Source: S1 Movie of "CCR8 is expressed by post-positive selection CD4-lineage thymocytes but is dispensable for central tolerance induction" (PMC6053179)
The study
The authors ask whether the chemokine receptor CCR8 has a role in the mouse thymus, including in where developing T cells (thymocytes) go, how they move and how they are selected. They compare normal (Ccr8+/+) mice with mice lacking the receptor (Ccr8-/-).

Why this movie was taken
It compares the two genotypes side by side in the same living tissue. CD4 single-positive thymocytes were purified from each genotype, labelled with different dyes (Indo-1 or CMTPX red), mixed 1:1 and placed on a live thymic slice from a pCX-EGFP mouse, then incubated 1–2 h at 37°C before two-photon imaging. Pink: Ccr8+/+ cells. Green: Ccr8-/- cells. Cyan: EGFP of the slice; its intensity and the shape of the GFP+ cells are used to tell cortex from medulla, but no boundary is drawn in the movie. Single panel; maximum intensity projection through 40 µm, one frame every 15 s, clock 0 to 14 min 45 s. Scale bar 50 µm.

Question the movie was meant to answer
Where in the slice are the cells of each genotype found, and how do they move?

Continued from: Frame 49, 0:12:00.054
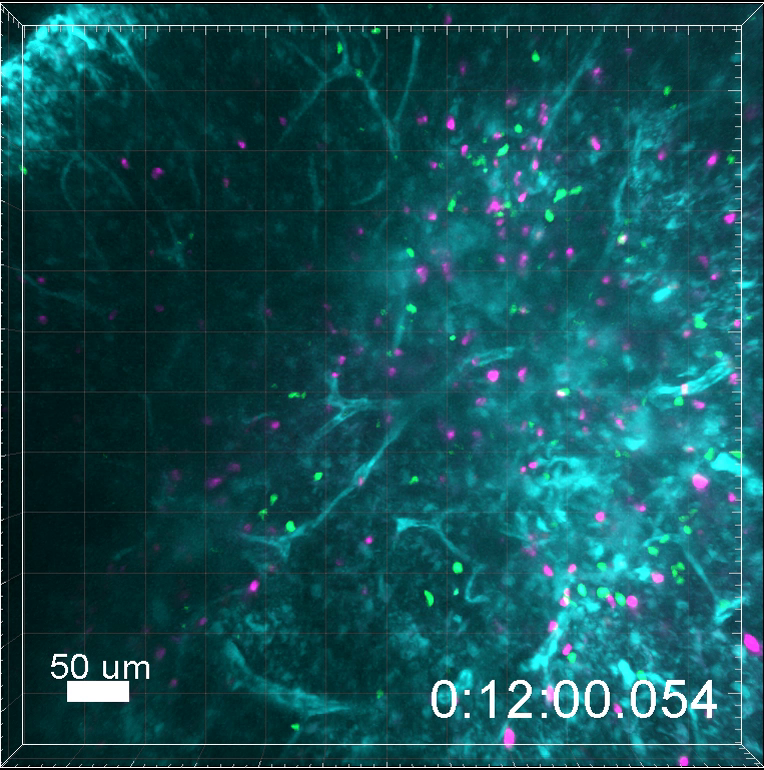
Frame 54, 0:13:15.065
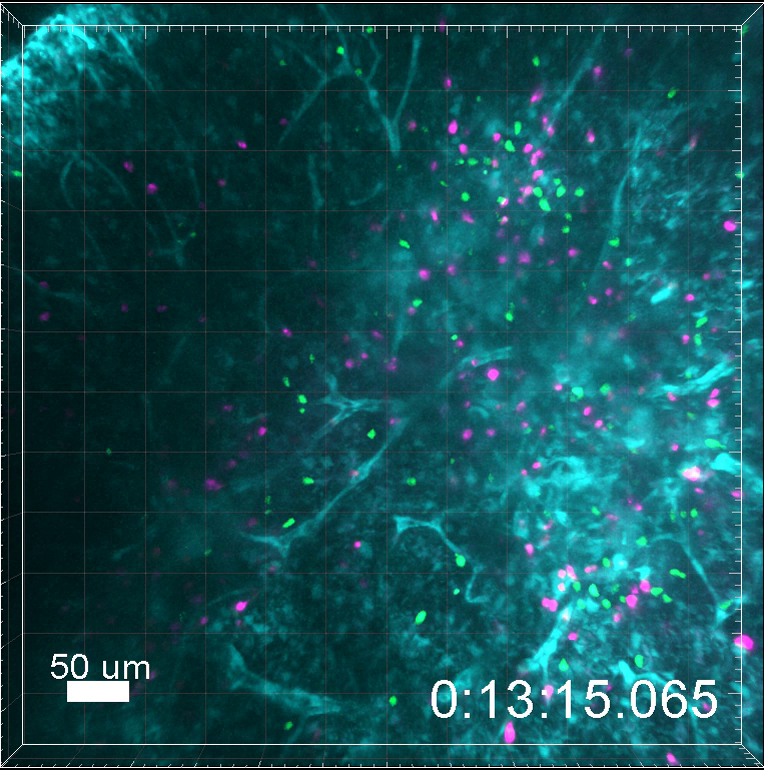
CD4 thymocytes keep gathering and dispersing at shared medulla-like sites, and both genotypes take part. At the upper end of the rod-like host structure nearest the large wild-type cell, two wild-type cells about 20 µm apart close until they touch or overlap by roughly 45 s, and others remain around them. Repeated visits make a local attraction, perhaps an antigen-presenting cell, plausible, though adhesion or chance could also hold cells here. Nearby, a compact Ccr8-/- group spreads apart, so mutants can still disengage. The mixed overlap beside the vessel-like strand also ends within about 30 s, leaving the Ccr8-/- signal distinct.

The large wild-type cell itself has not left the site it reached at 7:00, and a Ccr8-/- signal touches and partly overlaps it again from about 12:15. Another large wild-type cell, beside the bright wedge of host tissue, creeps only about 10 µm and overlaps another signal, either EGFP+ stroma or a mutant cell. At the dim margin, a wild-type cell crawls steadily about 19 µm away from the EGFP-rich region, while a Ccr8-/- cell farther in covers a similar distance. Such mixed headings argue against a uniform pull into the medulla. The arrested cell at the oblique vessel stays put, and compartment distribution has not visibly changed.

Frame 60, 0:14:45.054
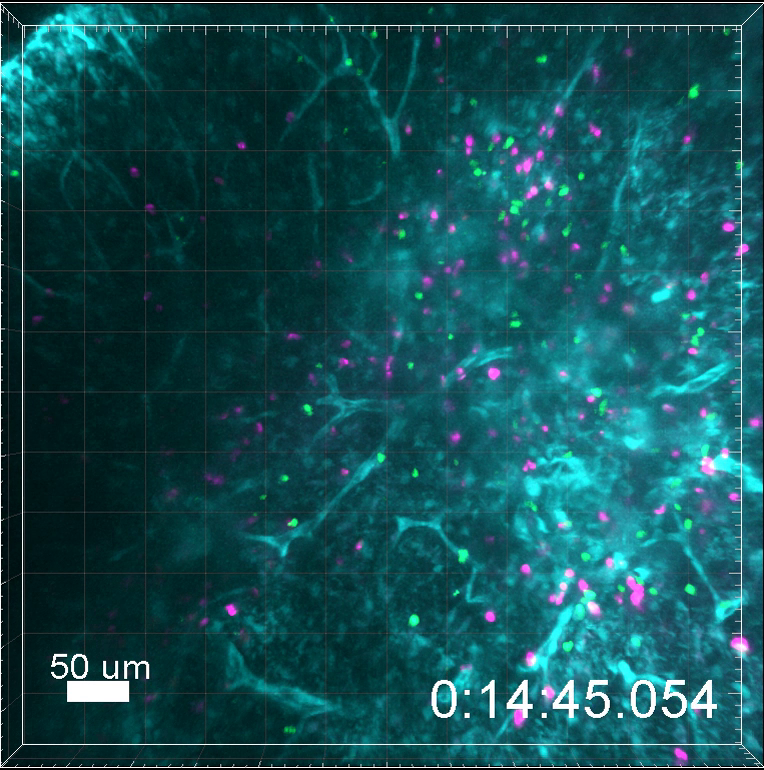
CD4 thymocytes of both genotypes end the movie as they began it, searching locally within a stable distribution. Several wild-type cells close into a compact group around the large wild-type cell, which still holds the site it reached at 7:00, about 50 µm from the tip of the nearest rod-like structure. A neighbouring Ccr8-/- cell crawls away about 16 µm, mostly in the first minute, then slows. In the upper medulla-like area, another mutant covers roughly 18 µm within 45 s, then stops. A third moves about 20 µm to the end of a long vessel-like strand. Run-and-pause motility therefore persists without CCR8, probably sustained by other receptors such as CCR7.

The other large wild-type cell, beside the bright wedge of host tissue, moves about 12 µm onto its edge, and the wild-type cell at the oblique vessel fragment has not left. Another brightens at the rod's lower end, probably arriving from depth.

Across 15 minutes, both genotypes remain concentrated in the EGFP-rich region, at about four-fifths in its brighter half, with neither streaming between compartments. Both cover a median of about 6 µm per minute. In the darkest third, however, detectable mutants thin from about nine to three, against roughly ten to eight for wild-type cells. Their tracks mostly end where they are rather than running into the medulla, so sinking out of the imaged depth or faint dye is more likely than migration. Subtle differences in positioning or speed would need replicate slices.

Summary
CD4 single-positive thymocytes search the thymic medulla by crawling over a fixed stromal scaffold, where antigen-presenting cells can test them for self-reactivity. Other work gives CCR7 a leading part in drawing them there and in their speed (PMC10325719). At 0:00, after 1–2 h in the slice, Ccr8+/+ and Ccr8-/- cells were already concentrated in the EGFP-rich, probably medullary region.

Both genotypes then alternated runs, often 10–20 µm per minute, with pauses, on headings that differed even between neighbours. This favours local steering over a uniform gradient. Arrest was reversible but could recur: a large wild-type cell held its place for about six minutes, ran about 20 µm to reach a mutant by 7:00, then stayed at that new site to the end. A Ccr8-/- cell overlapped it from about 7:45 to 11:15 before becoming distinct, and wild-type cells had gathered around it by 14:45. Two Ccr8-/- cells met by 9:15 and parted by 10:30. Real contact cannot be confirmed in the projection. By 14:45 neither population had visibly streamed between compartments, so local search took place within a stable distribution.

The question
The movie answers partly. Both genotypes are concentrated in the EGFP-rich, medulla-like region: averaged over the movie, about 82% of detectable wild-type cells and 80% of detectable Ccr8-/- cells lie in the brighter half of the tissue. Ccr8-/- cells therefore do not need CCR8 to occupy that region. Motility is also alike. Net displacement has a median of about 6 µm per minute in both genotypes, about a quarter of one-minute moves exceed 10 µm in each, and path straightness is similar. Neither population shows a net drift toward the medulla.

The movie cannot exclude modest differences in medullary enrichment, speed or directionality. This is one slice, automated tracks can swap between crowded cells, medullary entry mostly preceded imaging, no compartment boundary is drawn, and depth is projected. Unequal dye detection also affects the counts, since wild-type cells appear about 1.4 times as numerous. Depth-resolved tracking and counts across slices are needed.

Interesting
1. Long arrest beside vessel-like structures. A wild-type cell settles at the oblique fragment by about 4:00 and a Ccr8-/- cell sits at the lower end of the long strand from 0:00; both stay to 14:45. They could be adhering at perivascular sites, perhaps exit routes, or be unhealthy. The large wild-type cell's run after six minutes of arrest warns that stillness alone does not show death. Confidence is high for arrest, low for cause. Test with vessel and viability labels, integrin blockade and S1P receptor inhibition.

2. A persistent mixed gathering in the upper medulla-like area. Both genotypes occupy it throughout although members rearrange, and it holds about 20 detectable cells where an equal area elsewhere in the EGFP-rich tissue typically holds about 8. It may surround antigen-presenting cells or a local chemokine source. Confidence is high for the gathering, low for the cause. Test with dendritic-cell and epithelial reporters, MHC class II blockade and calcium imaging.

3. Mutants thin out in the darkest, most cortex-like third. Detectable Ccr8-/- cells there fall from about nine in the first minutes to about three at the end, while wild-type cells go from about ten to eight. Most mutant tracks end in place, so loss from the imaged depth or faint dye is likelier than migration into the medulla. Confidence is moderate for the fall in detection, low for a role of CCR8. Test by swapping dyes, counting in three dimensions and repeating over longer movies.

